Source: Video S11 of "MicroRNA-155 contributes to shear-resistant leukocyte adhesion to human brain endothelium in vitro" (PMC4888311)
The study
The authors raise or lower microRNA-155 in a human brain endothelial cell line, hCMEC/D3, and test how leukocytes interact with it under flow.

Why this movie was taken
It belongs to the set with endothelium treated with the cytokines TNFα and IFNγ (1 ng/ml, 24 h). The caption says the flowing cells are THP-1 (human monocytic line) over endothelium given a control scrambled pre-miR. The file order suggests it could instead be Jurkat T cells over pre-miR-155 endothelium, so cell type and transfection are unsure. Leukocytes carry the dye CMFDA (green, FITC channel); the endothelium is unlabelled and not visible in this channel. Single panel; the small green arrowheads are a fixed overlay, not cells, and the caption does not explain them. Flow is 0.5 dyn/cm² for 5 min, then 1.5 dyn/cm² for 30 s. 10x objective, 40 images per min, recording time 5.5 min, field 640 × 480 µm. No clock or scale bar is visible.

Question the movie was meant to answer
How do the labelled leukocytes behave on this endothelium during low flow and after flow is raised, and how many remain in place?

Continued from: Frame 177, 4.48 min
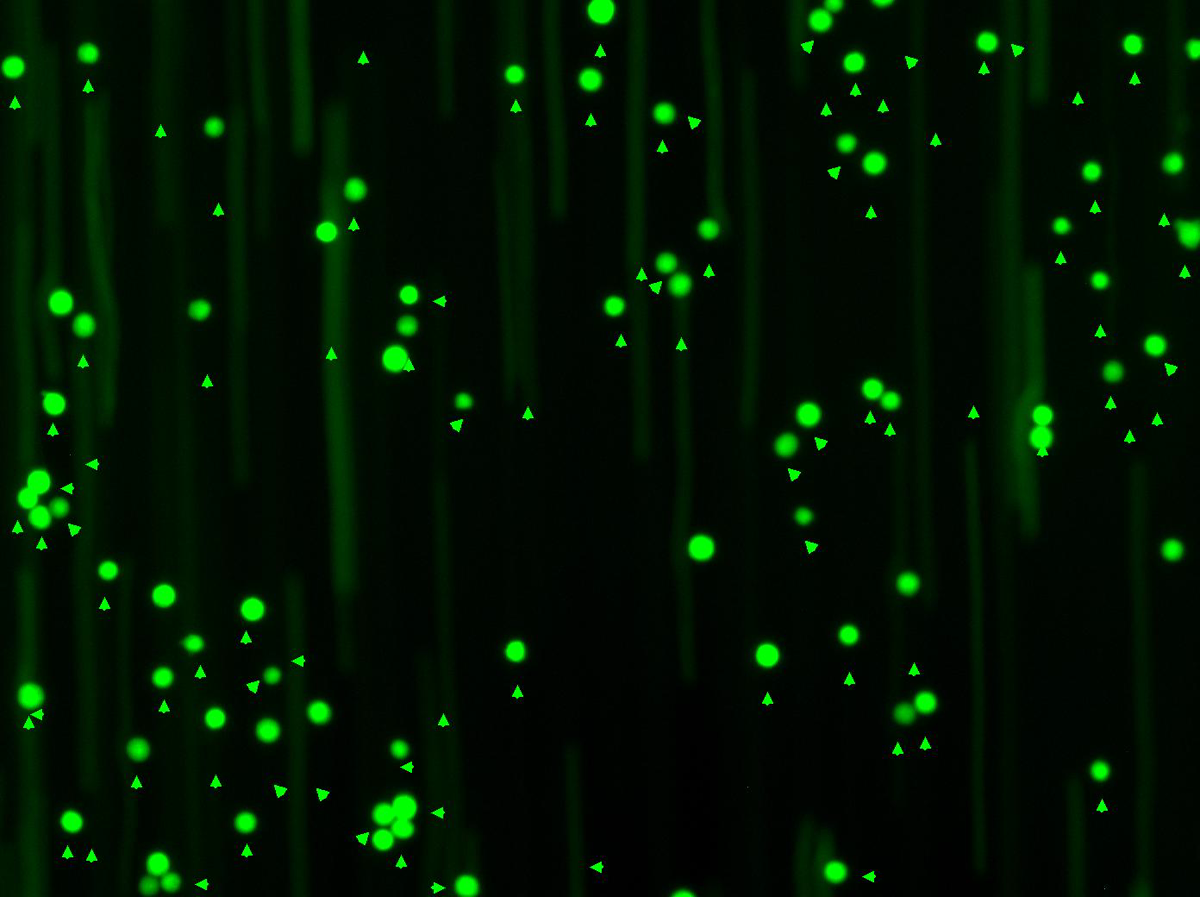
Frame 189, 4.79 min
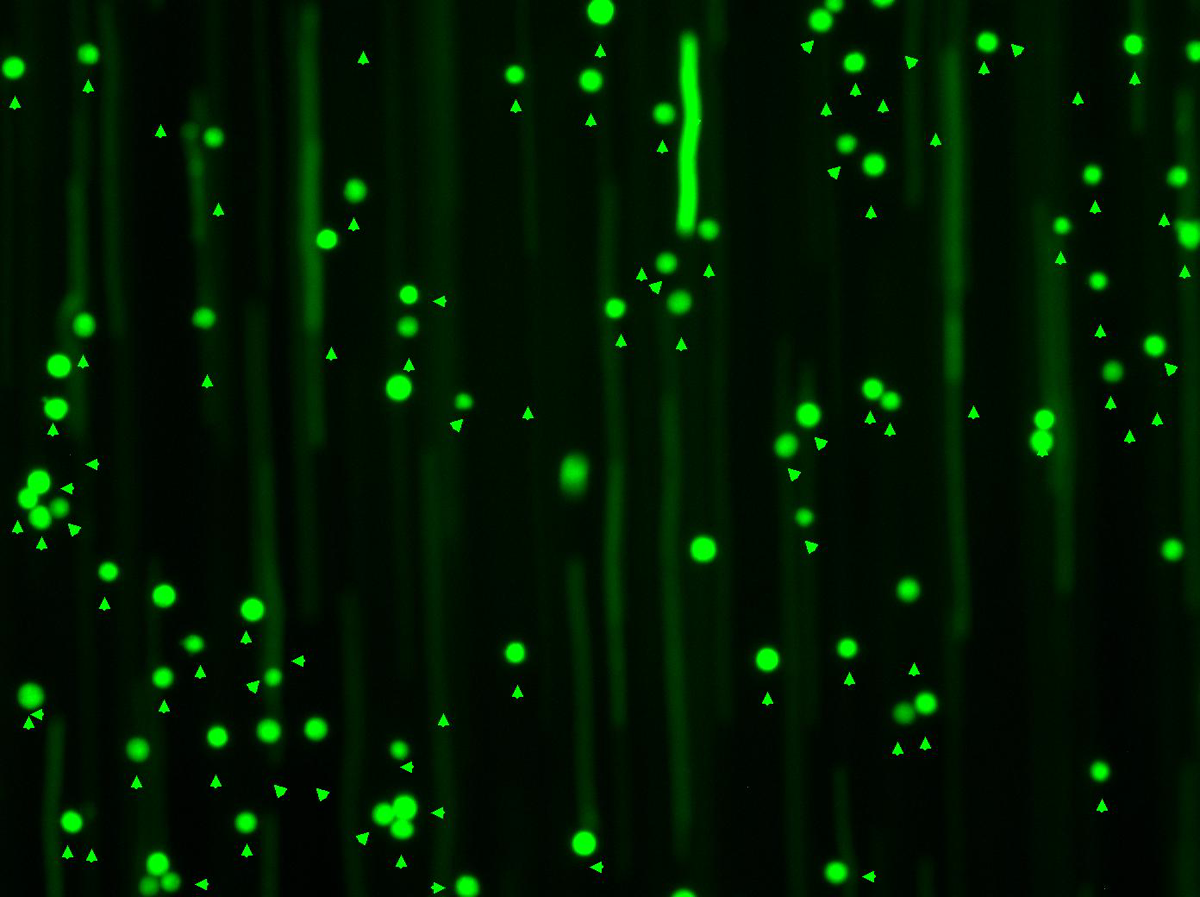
The endothelium's population is now close to steady, at about 81 leukocytes, because one arrival offsets one loss over 19 s at nominal low flow. A large newcomer is held without visible movement in two views 3 s apart, beside a formerly vacant arrowhead. One member of a cluster of four is swept off within about 3 s, while its three partners stay fixed.

Most change is in bonds already formed. One large cell rolls or creeps about 34 µm, slowing from 8–10 to 3 µm per 3 s, as expected if bonds accumulate. Another, nearly still at first, then slides about 15 µm, so its bonds are probably yielding. Several others creep 6–10 µm while neighbours stay put, which argues against a general rise in flow. Many creepers have arrowheads well ahead, probably marking their later positions.

A bright streak of about 100 µm is probably a fast, unbound cell near the surface; one blurred newcomer remains undecided.

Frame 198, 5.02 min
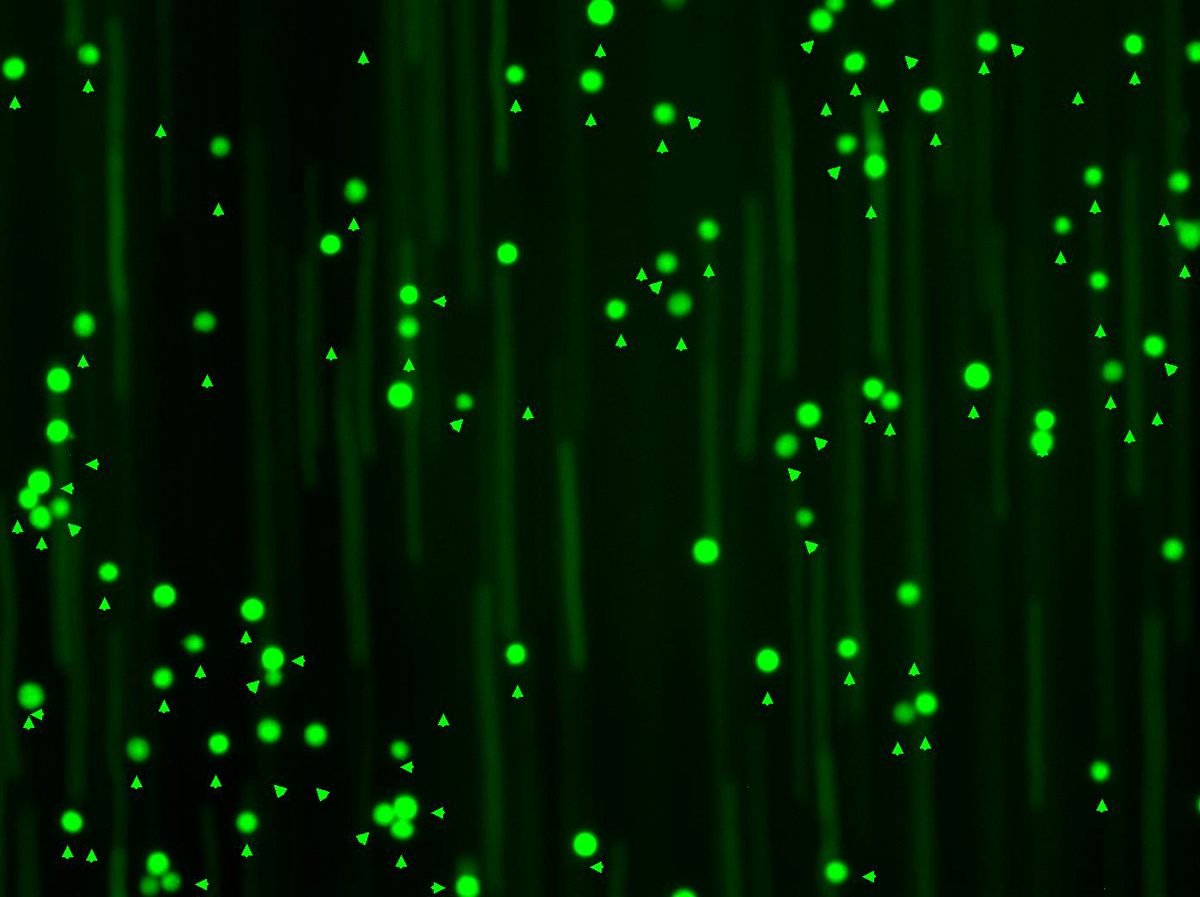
The endothelium resumes net recruitment, reaching about 85 leukocytes from 81 some 14 s earlier: four compact newcomers remain, no bound cell is clearly lost, and the blurred newcomer has gone. A large cell appears at the end of its own trail, then moves about 26, 2–3 and 1 µm between views; another moves about 6, 4, then 1 µm. Both brake as expected if bonds multiply until they balance drag, and both settle just upstream of formerly vacant arrowheads. A third holds from its first view, touching a smaller bound cell downstream, so local recruitment continues. The fourth is seen only in the last two views, so its arrest is undecided.

Older attachments mostly hold, though one cell creeps about 12 µm and its upstream neighbour about 8 µm.

The nominal step to 1.5 dyn/cm² is due now, yet streaks are not obviously longer and no cells detach together. The stronger drag has therefore probably not yet taken effect, and bond strength remains untested.

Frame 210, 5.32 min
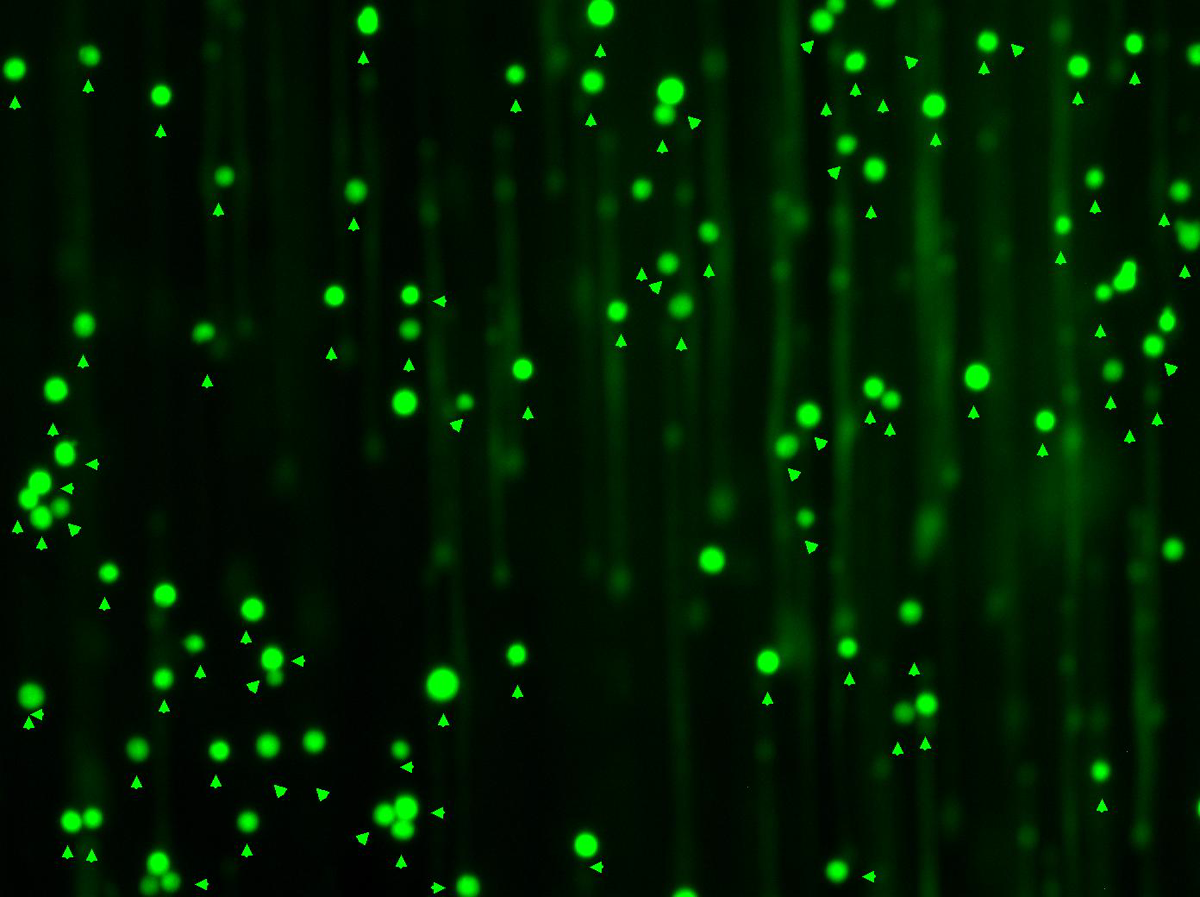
The endothelium reaches about 93 leukocytes, from 85, as nine arrivals outweigh one loss among previously bound cells, but in the latest view its bonds meet an abrupt jolt in flow. Loosely held cells jump together: one that had crept 1–2 µm per image moves about 17 µm, and about ten cells in all, including some nearly stopped, slip more than 4 µm. The downstream member of a long-held pair and a just-captured newcomer also disappear. Passing cells leave knotted streaks, as if speed changed repeatedly within one exposure, probably as the pump was switched; a companion movie shows the same knotting shortly before its flow rises. These streaks are not three times longer than before, so steady higher stress is not yet established.

Firm adhesion nevertheless holds: most cells barely move, so their integrin bonds are probably numerous enough to share the load. Before the jolt, captures matured as usual, with one very large newcomer moving about 17 µm in two images, then about 1 µm. Another cell rolls about 60 µm, speeding up to 15 µm per image before braking to 1–2 µm, and one newcomer slides some 60 µm past a touching pair without yet holding. Nearly all the arrivals sit beside formerly vacant arrowheads.

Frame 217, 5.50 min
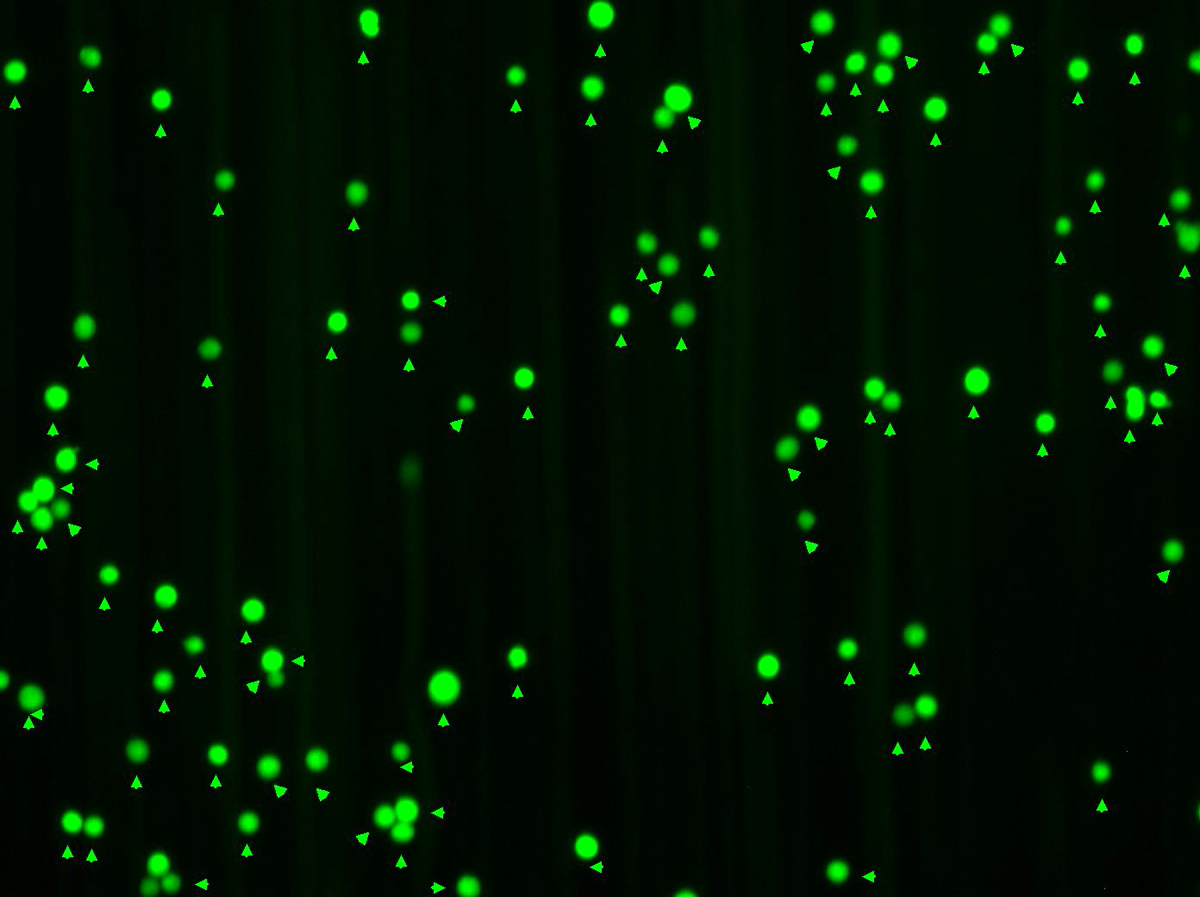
The endothelium ends the recording with about 94 leukocytes, against 93 earlier, so most bonds survive what looks like the real rise in flow. That rise comes only in the last two views, when passing cells thin into faint bands nearly as long as the field. At the same moment nearly every bound cell shifts about 1 µm downstream and not sideways, as expected if cells tilt or stretch their bonds under the added drag, though a small stage shift is possible.

The weakest attachments yield. One large cell creeps about 12 µm, stretches into a smear and is gone, and a second, nearly stationary, leaves only a blur about 37 µm downstream. The largest cell holds, so bond strength, probably set by integrins, matters more than size.

Before this, streaks had kept their usual length, and a touching pair slipped about 60 µm together and stopped beside bound cells. This suggests that leukocytes can bind one another, though not firmly enough to anchor them. A third cell later slid about 30 µm into that group.

The two lost cells had no arrowheads, while nearly every survivor has one, and two further arrowheads appear in the very last image beside held cells, making ninety. They almost certainly mark the cells scored as firmly adherent. Longer endurance at high flow remains untested.

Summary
Leukocytes bind cytokine-treated endothelium when bonds form beneath them faster than drag breaks them. α4β1–VCAM-1 and LFA-1–ICAM-1 are the probable pairs, but neither is visible here. The endothelium held no convincing leukocyte until about 2 min, largely because few labelled cells had come near the surface. Near-surface cells arrived from about 1.9 min, and the first brief captures followed at 2.09 min. Adherent leukocytes then rose to about 20 at 2.44 min, 37 at 2.80, 55 at 3.31, 81 at 4.48 and 93 at 5.32 min. This was a net gain: many cells braked within a few images and held, while others crept, slipped, were apparently recaptured, or left. About nine in ten cells held at 3.5 min were still there at 5.3 min, though most crept a few micrometres downstream. A jolt in flow at 5.32 min made weakly held cells jump. Stronger flow, nominally due at 5 min, took hold only in the last two views, when streaks lengthened and nearly every bound cell shifted about 1 µm downstream. Two large, weakly held cells were then lost, and about 94 remained at 5.50 min.

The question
The movie answers partly. At low flow, leukocytes clearly accumulate on this endothelium, mostly by rapid braking and firm arrest, with some creep and detachment (2.44–5.02 min; compare 2.80, 3.31 and 4.48). About 94 remain in the last frame, roughly 300 per mm², nearly all beside the arrowheads, which number 90 by the last frame and almost certainly mark the scored adherent cells. Most cells survive the apparent flow rise, but only about 3 s of clearly faster flow is visible, so lasting resistance is not shown. This movie cannot show what miR-155 does: a companion labelled THP-1 over pre-miR-155 endothelium ended with fewer cells, roughly 65, but two single fields with unequal cell delivery are not a test. Nor can it settle whether these are THP-1 or Jurkat cells; their typical size falls between those in a Jurkat and a THP-1 companion movie, with broad overlap.

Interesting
1. Leukocytes stop close to bound ones more often than chance predicts: about 22 of 92 arrests fell within 15 µm of a cell already bound, against about 6 expected for random placement. In the same flow lane they stopped upstream and downstream about equally, so simple blocking is not the whole story. Slowed local flow, ligand-rich endothelium or leukocyte–leukocyte binding could explain this. I am fairly sure of the clustering, not of its cause; uneven delivery across lanes could contribute. Map VCAM-1 and ICAM-1, and block leukocyte selectins or PSGL-1.

2. Some leukocytes apparently let go, travel about 50–185 µm, then stop again, suggesting that detachment leaves adhesion machinery usable and perhaps primed. Confidence is low to moderate, because a new cell could replace a lost one between images. Faster imaging and sparse two-dye labelling would test identity; integrin-activation reporters would test priming.

3. Bound leukocytes stay compact and their creep is downstream: of 112 tracked cells, about 90 ended more than 3 µm downstream and none more than 3 µm upstream. That fits drag-driven bond turnover rather than active crawling. In other work, CD4 T cells crawl upstream on ICAM-1 and downstream on VCAM-1 alone (PMC6527389), so these minutes may be too short for crawling. I am sure of the direction, less of the cause. Longer recording, flow reversal, and actin or LFA-1 inhibition would separate these.

